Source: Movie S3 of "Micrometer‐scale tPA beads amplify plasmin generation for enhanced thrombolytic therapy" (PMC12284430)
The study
The authors attach the clot-dissolving enzyme activator tPA to beads of 0.1 or 1 µm diameter and compare them with free tPA, in fibrin gels and in a mouse stroke model.

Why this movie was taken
To watch a treated clot directly in a living, anaesthetised male C57BL/6J mouse. A clot was made in the middle cerebral artery by injecting Rose Bengal and thrombin and lighting the vessel with 530 nm light for 10 min. The treatment, 1 µm beads carrying 4.5 mU of tPA, was injected through the tail vein. Two-photon microscopy through a cranial window, single panel. Rhodamine 6G labels blood cells; in the heat map, brighter means higher cell density within the clot. Printed clock (minutes:seconds) runs from 00:00 to 04:59; its zero relative to injection is not stated.

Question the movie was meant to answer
What, if anything, happens to the clot and the vessel after this treatment, when, and where?

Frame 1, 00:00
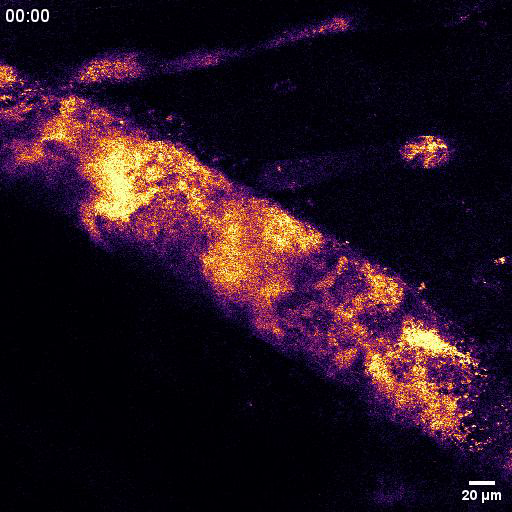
The middle cerebral artery branch here is plugged by a thrombus: platelets and leukocytes, held with trapped red cells in a fibrin mesh. Normally such an artery carries blood too fast for single cells to be resolved in a slow scan. Rose Bengal and green light injure the endothelium and activate platelets, while thrombin converts fibrinogen to fibrin. tPA reverses the last step by turning fibrin-bound plasminogen into plasmin, which cuts the mesh. The experiment asks whether tPA carried on 1 µm beads can reach and open such a plug; neither beads nor fibrin is labelled, so lysis must be inferred from the cells.

At clock zero, rhodamine-positive cells fill most of an approximately 80–90 µm wide lumen. In other work this dye accumulates in the mitochondria of platelets and leukocytes, so the brightest masses are probably dense aggregates of these. The clot is uneven: compact masses alternate with dim pockets, perhaps red cells, fibrin or plasma, and no continuous open channel is evident. Toward one end the packed mass breaks into scattered, streaky specks, possibly cells moving at the clot's edge. Smaller neighbouring vessels also contain labelled cells. One frame cannot show flow direction, or whether lysis has already begun.

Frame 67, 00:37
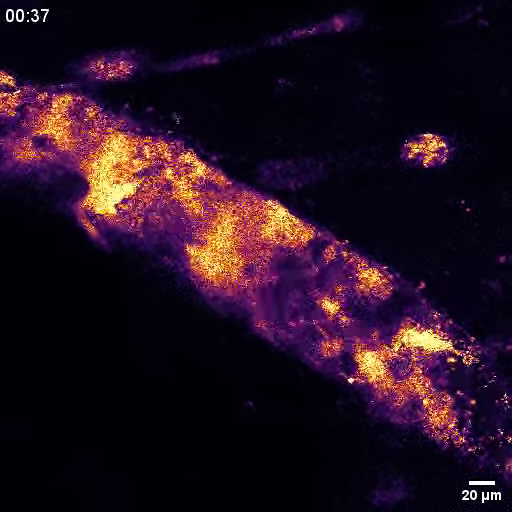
The clot is creeping along the artery from the first seconds, away from its ragged end, while its loose interior loses cells. By 00:37 aggregates in its middle have moved roughly 9–14 µm, but the ragged end only 3–5 µm and the opposite end about 5 µm. Neighbouring vessels move by about 1 µm or less, so this is not tissue drift. The middle thus slides faster than either end, stretching the clot near the ragged end and packing it ahead. Pressure on a yielding, partly anchored plug would explain this; whether plasmin made it yield cannot be seen.

Beyond the central mass, a dim zone deepens and widens gradually, and the web of cells crossing it thins into islands, one of which becomes more compact. Plasmin opening the loose mesh fits this, but platelet contraction could also gather cells. The brightest mass narrows but holds; platelet-rich clots resist tPA in rats (PMC4318170). The artery keeps its width and no continuous channel crosses the clot, so reopening is not yet shown.

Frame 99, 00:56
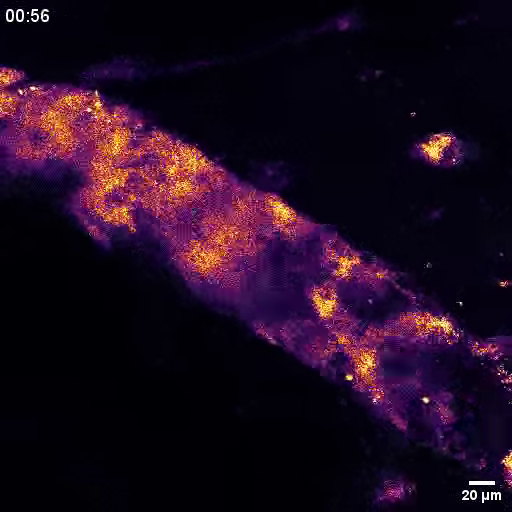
The clot keeps creeping, its middle advancing another 5–10 µm, and now its dense aggregates dim as well as its loose interior. The brightest mass, beside the wall notch, dims and breaks into smaller patches. Toward the ragged end, the packed cells thin gradually at first, then between about 00:49 and 00:56 a dim pocket opens where they had bridged two aggregates. The earlier dim zone persists, and one island within it enlarges.

Plasmin could be loosening the fibrin that ties aggregates together, and the stretching of the slower ragged end could help part them, but no departing clump can be followed. Changing depth is a serious alternative for the dimming: from about 00:48 the round neighbouring vessel shifts sideways by nearly 8 µm while another near the lower wall stays put and brightens, as expected of an oblique vessel cut at a new level, and a thin vessel nearly vanishes. The dimmed aggregates are therefore weak evidence of lysis. The artery keeps its width, and cell bridges still separate the pockets, so restored flow is not shown.

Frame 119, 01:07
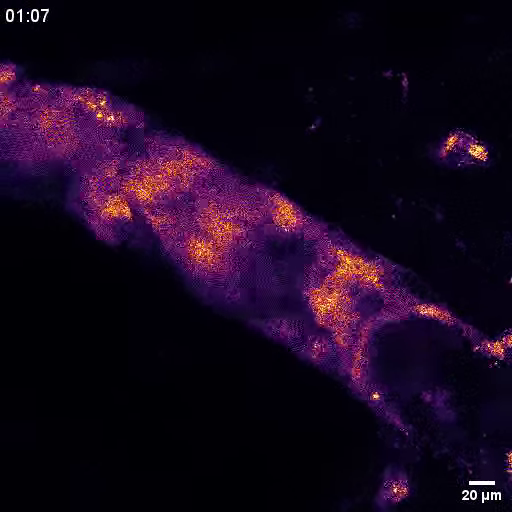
The clot's ragged end now shows a rounded cavity, but it appears just as the tissue moves in depth, so only part of the change can be read as clearing. Between about 00:56 and 01:01 the scattered cells in that pocket largely disappear and its border becomes a smooth, concave rim, which then holds to 01:07. In the same seconds the round neighbouring vessel slides about 25 µm sideways and splits into two spots, a thin vessel fades and the vessel near the lower wall brightens without moving: a different level of the tissue is in view.

The thinning there had begun earlier, so plasmin loosening fibrin from this exposed face, with plasma or blood carrying cells away, remains plausible; no flow is resolved. The islands beside the cavity join into a curved band and the pocket they enclose shrinks, through rearrangement or because the new level shows them connected. Much of the dimming at the opposite end has the same ambiguity.

Creep along the artery is slow here, mostly a few micrometres. Cells still span the artery behind the cavity, so reopening is not shown.

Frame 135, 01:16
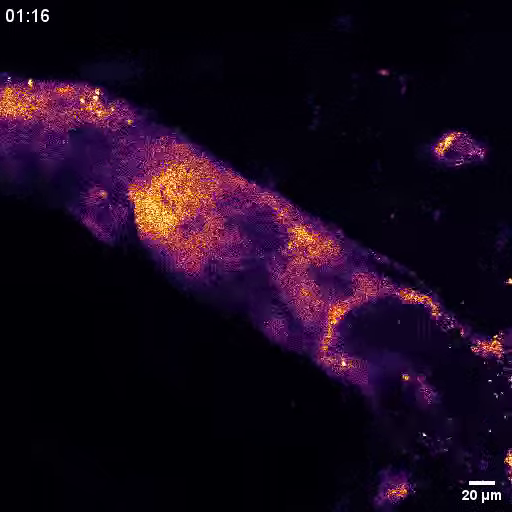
The clot's creep has accelerated about tenfold: its rear half now slides along the artery at roughly 3 µm per second, against about 0.3 in the first 45 seconds. The cavity's concave rim advances by about 30 µm and the aggregates behind it shift the same way, while the far end moves only 8–9 µm, so the clot is being shortened and packed. The vessel near the lower wall stays in place and the round one shifts only a few micrometres, so sideways drift cannot explain this.

Ahead of the rim, two separate aggregates merge gradually, then brighten sharply from about 01:14 into one dense mass, while the cells at the opposite lower wall thin. Anchors are probably yielding one after another, so blood pressure moves the plug faster; plasmin cutting fibrin could cause this, but fibrin is not seen. Platelet contraction could add to the packing. Scattered specks appear in the cleared segment, perhaps blood cells entering.

A focal shift may contribute to the brightening, because the round vessel's pattern changes again. Cells still bridge the artery, so a continuous channel is not shown.

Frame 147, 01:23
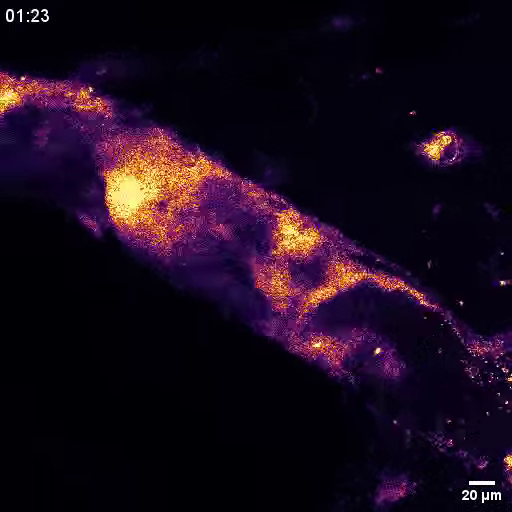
The clot keeps sliding along the artery while its leading mass packs into a denser plug. That mass moves roughly 25 µm and brightens progressively, and the rim and lower-wall cells behind it keep pace at about 20–24 µm. The aggregate against the upper wall lags at about 14 µm, so the clot deforms as if that wall still drags on it. The vessel near the lower wall stays within about 1 µm. The round one moves about 20 µm the same way as the clot, but as it did earlier when the level in view changed, so the tissue is returning in depth rather than being carried sideways.

Ahead of the mass, cells thin beneath the upper-wall band, leaving dim space against a rounded face. Pressure on a weakened clot would explain both sliding and packing; platelet contraction or the returning depth could also raise the signal.

At the other end, the rim flattens and thins, and late in the interval it separates from the lower-wall clump. The cluster at the upper wall beside the cavity disperses into specks, perhaps released cells. Cells still obstruct the lumen, and through-flow is not shown.

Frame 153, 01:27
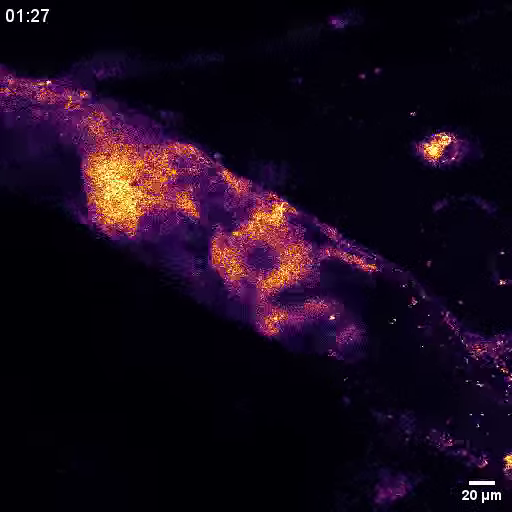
The clot is now being driven along the artery as a soft, deforming body, and its rear moves fastest. Over about four seconds, the aggregates behind the leading mass and the lower-wall clump advance steadily, many by roughly 40 µm. The dense leading mass moves only about 10 µm, while the nearby small vessel barely shifts, so tissue motion cannot explain most of this. The clot shortens as its rear catches up, which fits blood pressure pushing a mesh weakened by plasmin against a slower front.

The rear aggregates close into a ring around a dim pocket, and the ring pulls away from the strand along the upper wall, probably a torn attachment. The lower-wall clump travels with the ring on a thin bridge, so the separation I described was incomplete. The leading mass becomes less compact and cells thin beneath it, though a focal change could contribute. Scattered specks follow into the vacated lumen, perhaps blood cells, but through-flow is still not shown.

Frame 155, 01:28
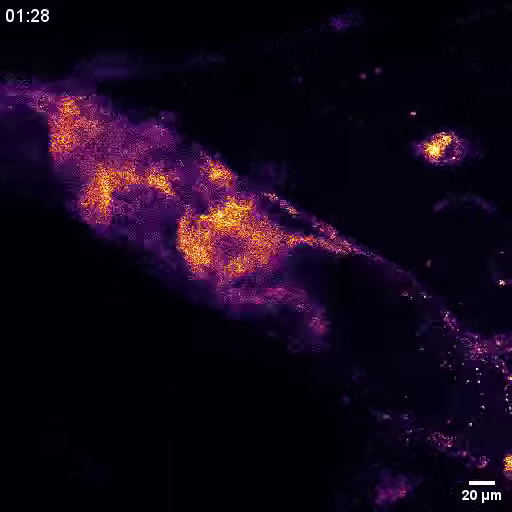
The clot's front has now given way and is advancing too, so the slower leading end no longer holds back the rear. In about a second the ring moves roughly 25–30 µm along the artery, and packed cells at the front advance by a similar distance. The dense leading mass opens up: its upper part dims first, then cells appear farther ahead, leaving an arch around a dim pocket. The strand of cells lining the artery beyond it largely disappears.

Plasmin has probably weakened fibrin enough for blood pressure to stretch the plug apart. The neighbouring small vessel stays nearly unchanged, which argues against a field-wide focal shift, though the clot could be rolling through the imaging plane. That could also explain why the ring's pocket fills in and the lower-wall clump dims.

A thin tether of cells now joins the ring to the upper wall, so the attachment I called torn was probably only stretched. The vacated segment lengthens, but cells still obstruct the artery ahead.

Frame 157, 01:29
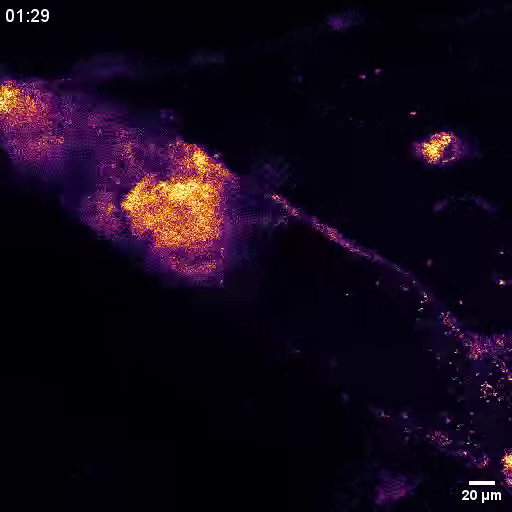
The clot has let go of its tether and is accelerating along the artery. The ring moves nearly 50 µm in about a second, roughly 20 µm first and then nearly 30 µm, while the small neighbouring vessel stays in place. The tether to the upper wall is still visible halfway through, then largely disappears as the ring pulls away. The cells lining that wall remain, so the link probably failed at the clot's side, although it could have left the imaging plane.

The front aggregate travels a similar distance and begins to leave the field. The arch behind it breaks into faint patches, and the ring fills in and closes on a slower aggregate at the upper wall. This fits blood pressure driving plasmin-weakened fibrin off its anchors, with compression or rolling through focus filling the ring.

The vacated lumen is longer and nearly free of labelled cells apart from shifting specks. Displacement of this sort could carry the blockage downstream; cells still span the artery ahead, so reperfusion is not shown.

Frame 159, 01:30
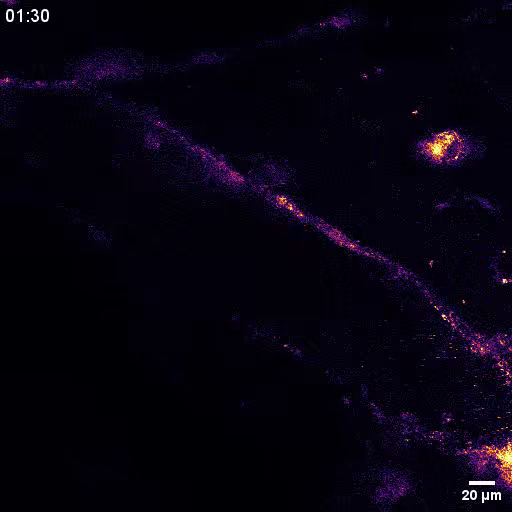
The artery segment has opened: the clot has left the field in one piece or in fragments, within a single frame interval of about half a second. To clear the view, its rear must have moved nearly 200 µm, against about 30 µm in the preceding interval. Dissolution in place would hardly be this fast, and the small neighbouring vessel is unchanged, so a focal shift is unlikely. Plasmin probably weakened the fibrin anchors until blood pressure expelled the remainder, as the earlier creep, stretching and tether loss suggested.

The lumen now looks dark between two walls still about 90 µm apart. Toward the upstream end, specks become short streaks along the scan lines, as expected of cells moving fast, so flow has probably resumed. A thin layer of cells, likely platelets and leukocytes on injured endothelium, remains along the upper wall. At the upstream lower wall, a small bright spot at the edge of the field becomes a larger aggregate as the clot leaves, perhaps cells brought in by the returning flow. The clot's fate is unseen; it could lodge downstream, so tissue reperfusion is not shown.

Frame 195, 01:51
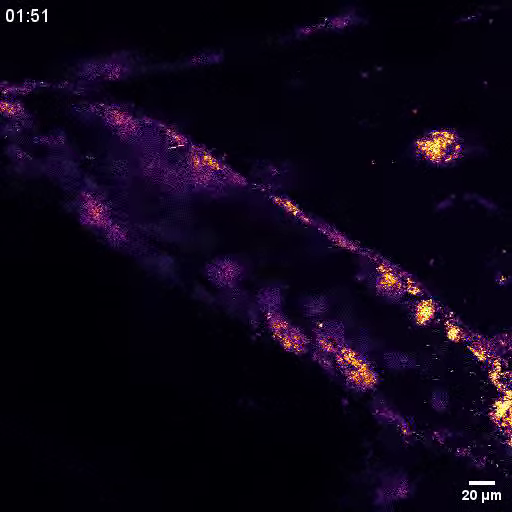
The injured artery wall is collecting cells again after the clot left, so reocclusion has become a risk even though the lumen still has a clear path. From about 01:34, rhodamine-positive cells build up gradually on both walls. Scattered clumps on the upper wall grow denser, and one now stands slightly off it. On the lower wall, an initially hollow arc of cells fills into a clump roughly 45 µm long, brightest at its upstream end with a fainter tail downstream.

That shape fits platelets, perhaps with leukocytes, being captured from flowing blood. Plasmin cuts fibrin but does not repair endothelium, so the wall probably still binds platelets. Settling residual clot or a slight focal change could contribute, but the steady small vessel and patchy growth argue against focus alone.

Sparse streaks persist upstream, consistent with flow. The aggregate at the upstream lower wall was gone by 01:32, probably carried off, and another then grew nearer the upper wall.

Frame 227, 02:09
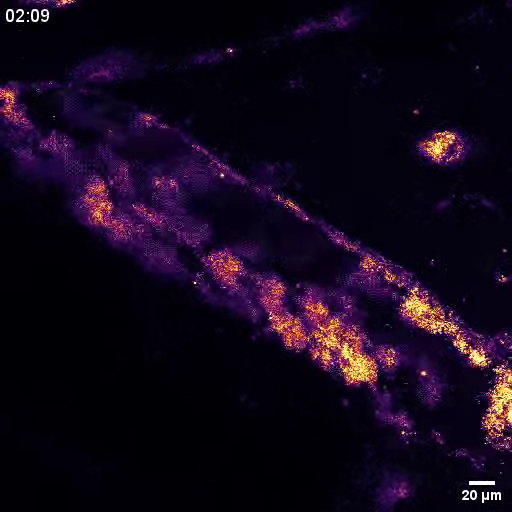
The artery is rethrombosing: cells are accumulating on both walls faster than they leave, and the open channel is narrowing. On the lower wall, separate clumps brighten gradually, thicken into the lumen and merge by 02:09 into a mass roughly 100 µm long. Opposite it, bead-like clumps join into a dense band, while the upstream aggregate also enlarges. Between the facing masses, the gap shrinks from about 50 to 30 µm.

Platelets, probably with leukocytes, are likely being captured on injured endothelium, then recruiting more through ADP, thromboxane and residual thrombin. In other work, narrowing raises shear and favours von Willebrand factor-mediated capture. Plasmin would not directly block this platelet adhesion.

Accumulation is not uniform: downstream upper-wall cells thin, and one upper-wall clump flattens and breaks up after about 02:03, perhaps shedding cells. These opposite changes, beside a fairly steady small vessel, argue against focus alone. A dim path remains between the walls, but sparse specks cannot show how much flow persists.

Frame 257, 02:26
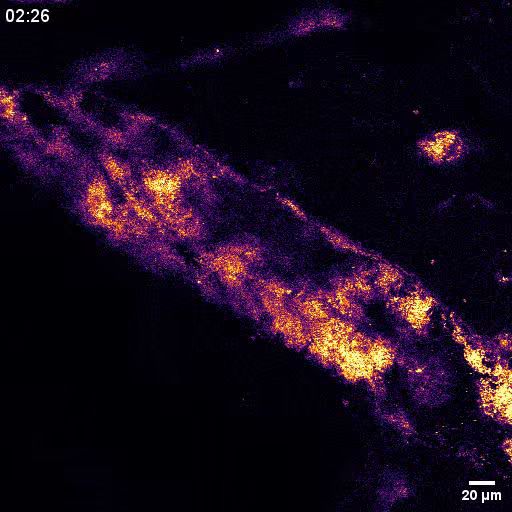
The artery is closing again: growing cell masses now meet across the lumen, so the channel I described at 02:09 no longer looks continuous in this plane. Cells accumulate gradually between the lower-wall mass and the opposite wall, and from about 02:21 they form a bridge around a dim pocket. The lower-wall mass also absorbs a small neighbouring clump. Downstream, aggregates brighten, one sharply between 02:15 and 02:18, and fill in towards the upper wall.

Activated platelets are probably recruiting others, with thrombin perhaps laying down new fibrin; downstream clumps could also include cells shed from upstream. The thrombus remains mobile: the upstream aggregate shifts roughly 15–20 µm downstream, while the upper-wall band thins and separates, perhaps under shear or platelet contraction.

The steady small vessel argues against a general focal shift, although compression may exaggerate the final diffuse haze. Upstream streaks suggest some cell movement persists, and flow could pass outside this plane, so complete reocclusion is not shown.

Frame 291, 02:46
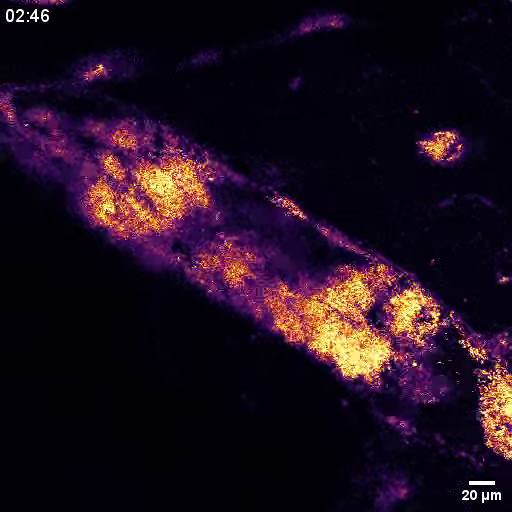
The reformed thrombus is consolidating in place: its cell masses stay almost stationary while they become denser and broader, unlike the earlier clot that slid before leaving. The bridge across the artery brightens steadily and thickens, shrinking the pocket beside it. The upper-wall clump spreads upstream from about 02:36, enclosing a new small pocket by 02:46. Downstream, neighbouring aggregates fill in, mostly by 02:40, to form a mass nearly 100 µm long.

Continued platelet capture, perhaps with leukocytes, probably drives this growth; platelet contraction and new fibrin could hold it against pressure. Any tPA still present is evidently not preventing it here, but neither the beads' presence nor their activity can be judged.

The upstream aggregate also extends along its wall, fusing with a separate clump, while the strand linking it to the bridge thins late, perhaps through shear. The small vessel's signal stays fairly steady, so focus alone is unlikely. Dim lumen persists between masses, and only sparse streaks remain upstream; flow is probably reduced, but complete occlusion is unproven.

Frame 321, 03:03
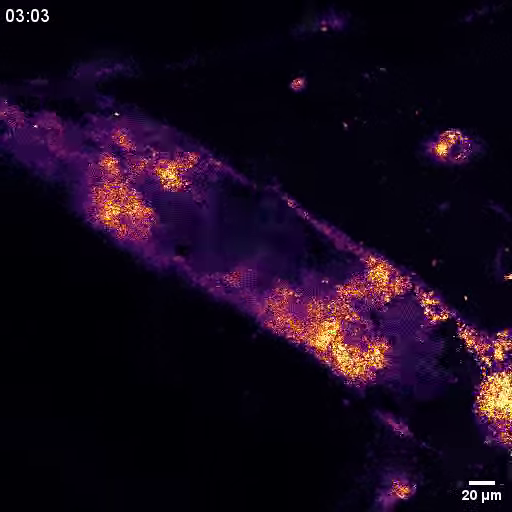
The reformed thrombus first closes up further, then appears to lose cells, but part of that late loss may not be real. Until about 02:55 the upper-wall clump fuses with the bridge and their pocket partly fills, consistent with continued platelet capture. At 02:57 and again at 02:59 a piece of the lower-wall mass vanishes for a single frame and is back in the next, while the downstream mass and round vessel do not change. Cells cannot be shed and recaptured in about half a second, so this is a flicker of the record or a brief jolt.

The sustained thinning begins after about 03:00, and by 03:03 the bridge has lost about half its signal and the lower-wall and downstream masses have dimmed too. The round vessel begins to shift and change pattern in the same seconds, and small neighbouring spots brighten, so depth motion shares in it and true loss cannot yet be separated out.

The loss between the masses is more convincing: a loose clump there fades gradually from the start, perhaps released by shear or residual plasmin. The upstream aggregate stays dense. Cells still narrow the artery, so renewed opening is not shown.

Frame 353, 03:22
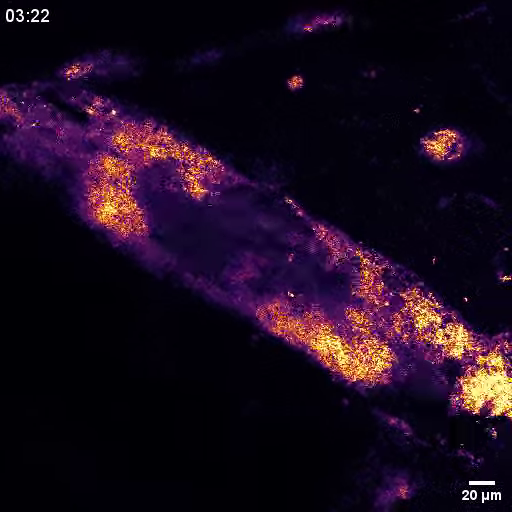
The reformed thrombus fades and returns as the tissue moves in depth, but it returns thinner, so real loss is mixed in. The bridge and lower-wall mass nearly vanish by 03:06 while the round vessel slides about 10 µm sideways, then reappear in almost the same places by 03:12–03:16 as that vessel comes back and the upstream aggregate, which had broadened, narrows again. Once the level is nearly restored, the bridge still has only about half its 02:58 signal, against roughly three-quarters or more for the lower-wall and downstream masses. Shear, perhaps with residual plasmin, has probably stripped the loose cells spanning the lumen.

From 03:12 the changes are steadier. Upper-wall clumps thicken into a dense chain reaching the upstream aggregate, while the downstream cells form an arch whose upper limb extends along the wall and into the lumen by 03:22. Continued platelet capture, perhaps with leukocytes, is likely, although a small remaining depth change may contribute. The bridge's upper-wall clump meanwhile loosens and stretches, perhaps under shear. A broad dim lumen persists between the arch and the bridge, but cells narrow both ends; whether blood still passes is not shown.

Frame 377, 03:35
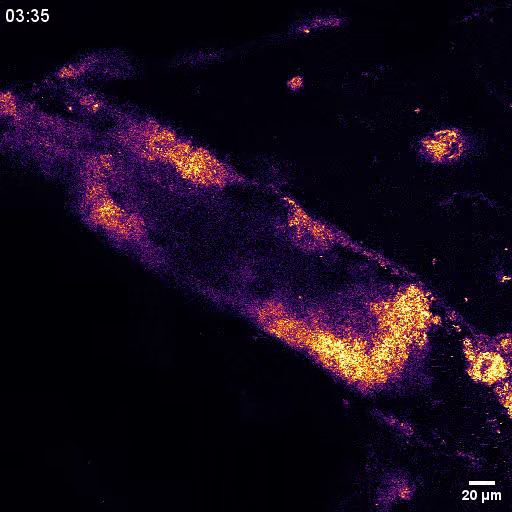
The reformed thrombus has torn from its upstream aggregate and packed into a plug across the artery. The upper-wall chain first loosens, while cells fill in between it and the lower-wall mass. Between about 03:26 and 03:28 the chain parts abruptly, leaving a dark gap of roughly 25–30 µm, and its cells appear to swing downstream against the lower-wall mass. The upstream aggregate also loses much of its area and shows a hollow, while the small round vessel stays in place, so focus alone is unlikely.

Blood pressure probably broke weak links and compressed the freed cells, perhaps with residual plasmin helping; platelet contraction could add to the packing. The chain I described at 03:22 was therefore only loosely held.

From 03:28 the plug stays put, its upper limb slowly narrowing into a V that reaches nearly to the upper wall. Downstream, the arch separates as its lower limb thins. The plug obstructs this plane; flow past it is not shown.

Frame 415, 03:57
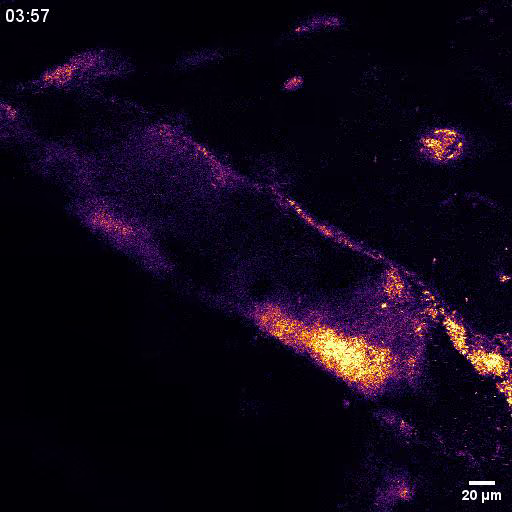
The plug across the artery is coming apart at its upper limb while its lower-wall base holds. The limb thins from about 03:39 and by 03:46 is a separate upper-wall clump that keeps shrinking; the base rounds into a compact mass. Shear probably strips weakly joined platelets from the limb, with residual plasmin possibly helping, while tighter contacts or contraction preserve the base. The plug's stillness at 03:35 therefore did not mean it was stable.

Upstream, the aggregate's hollow fills and a chain of cells extends about 50 µm downstream along the upper wall, mostly by 03:50, bridging the gap left by the earlier tear. Fresh platelet capture or shear drawing out the aggregate could explain this.

Downstream, the upper-wall aggregate fades gradually and a wall clump flattens to a thin lining, suggesting cell loss. The round vessel stays steady, but another small vessel dims and partly recovers, so depth motion may contribute. Faint cells still span the lumen, so renewed flow is not shown.

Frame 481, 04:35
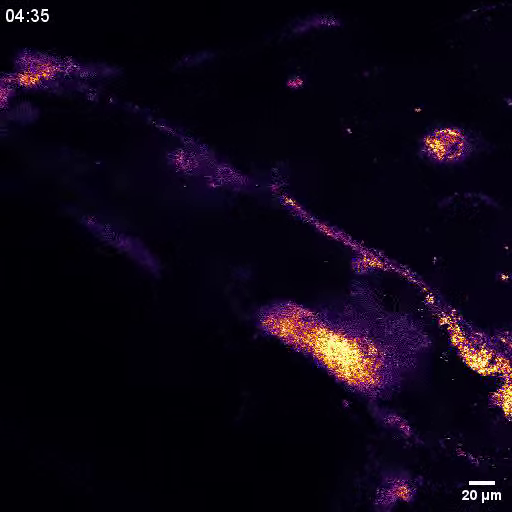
The artery is partly clearing again: the faint cells spanning it thin out, while the dense lower-wall base persists. The upper-wall remnant of the plug shrinks to a thin lining by 04:22, and the haze between it and the base fades, leaving a dim path beside the upper wall. Flow probably strips loosely held platelets while tighter contacts or fibrin hold the core; residual plasmin may help, but this selective loss does not require it.

Upstream, the chain that had bridged the tear is itself unstable. A rounded clump separates from the aggregate by 04:03 and is gone by 04:10, probably shed. The aggregate then broadens and extends downstream again by 04:35, when a small clump also reappears on the upper wall, so capture continues alongside loss.

Downstream, the lower-wall cells fade gradually. The round vessel is steady, arguing against focus alone, though compression may erase some haze. A few short streaks beside the aggregate suggest moving cells, but sustained reperfusion is unproven.

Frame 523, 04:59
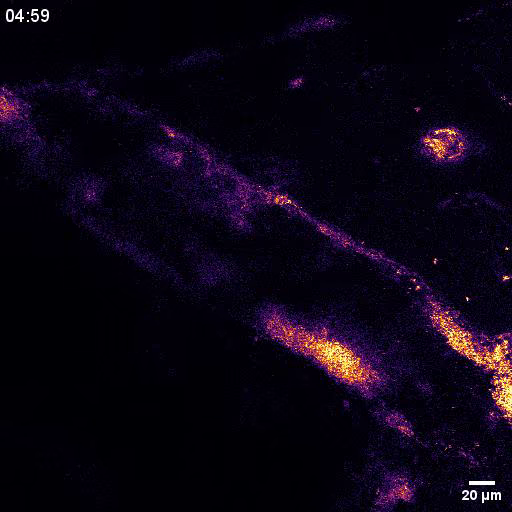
The artery ends partly open but still unstable, with platelets and probably leukocytes moving along the wall rather than only being lost or captured. The lower-wall base holds while its loose upstream fringe thins, leaving a dim path about 50 µm wide. Opposite it, the small upper-wall clump first slides about 25 µm, then jumps roughly 50 µm further downstream within one frame interval at 04:42 and catches on the wall, where it is drawn into a hook by 04:55. Flow strong enough to drag it is the likely cause, so these clumps are only loosely tethered; its diffuse look at 04:59 is partly compression.

Beside the downstream end of the artery, an aggregate in the neighbouring small vessel, outside the upper wall, slides out of the field between about 04:48 and 04:50, while a separate mass stays in the artery at the field edge and faint lower-wall cells appear. Upstream, two dense clumps join, so a source of fragments remains. The round vessel stays steady.

Overall, expulsion near 01:30 opened this segment, then rethrombosis and patchy shedding followed. Weakening by bead-borne tPA fits, but without an untreated control this movie cannot prove it, and sustained flow is not shown.

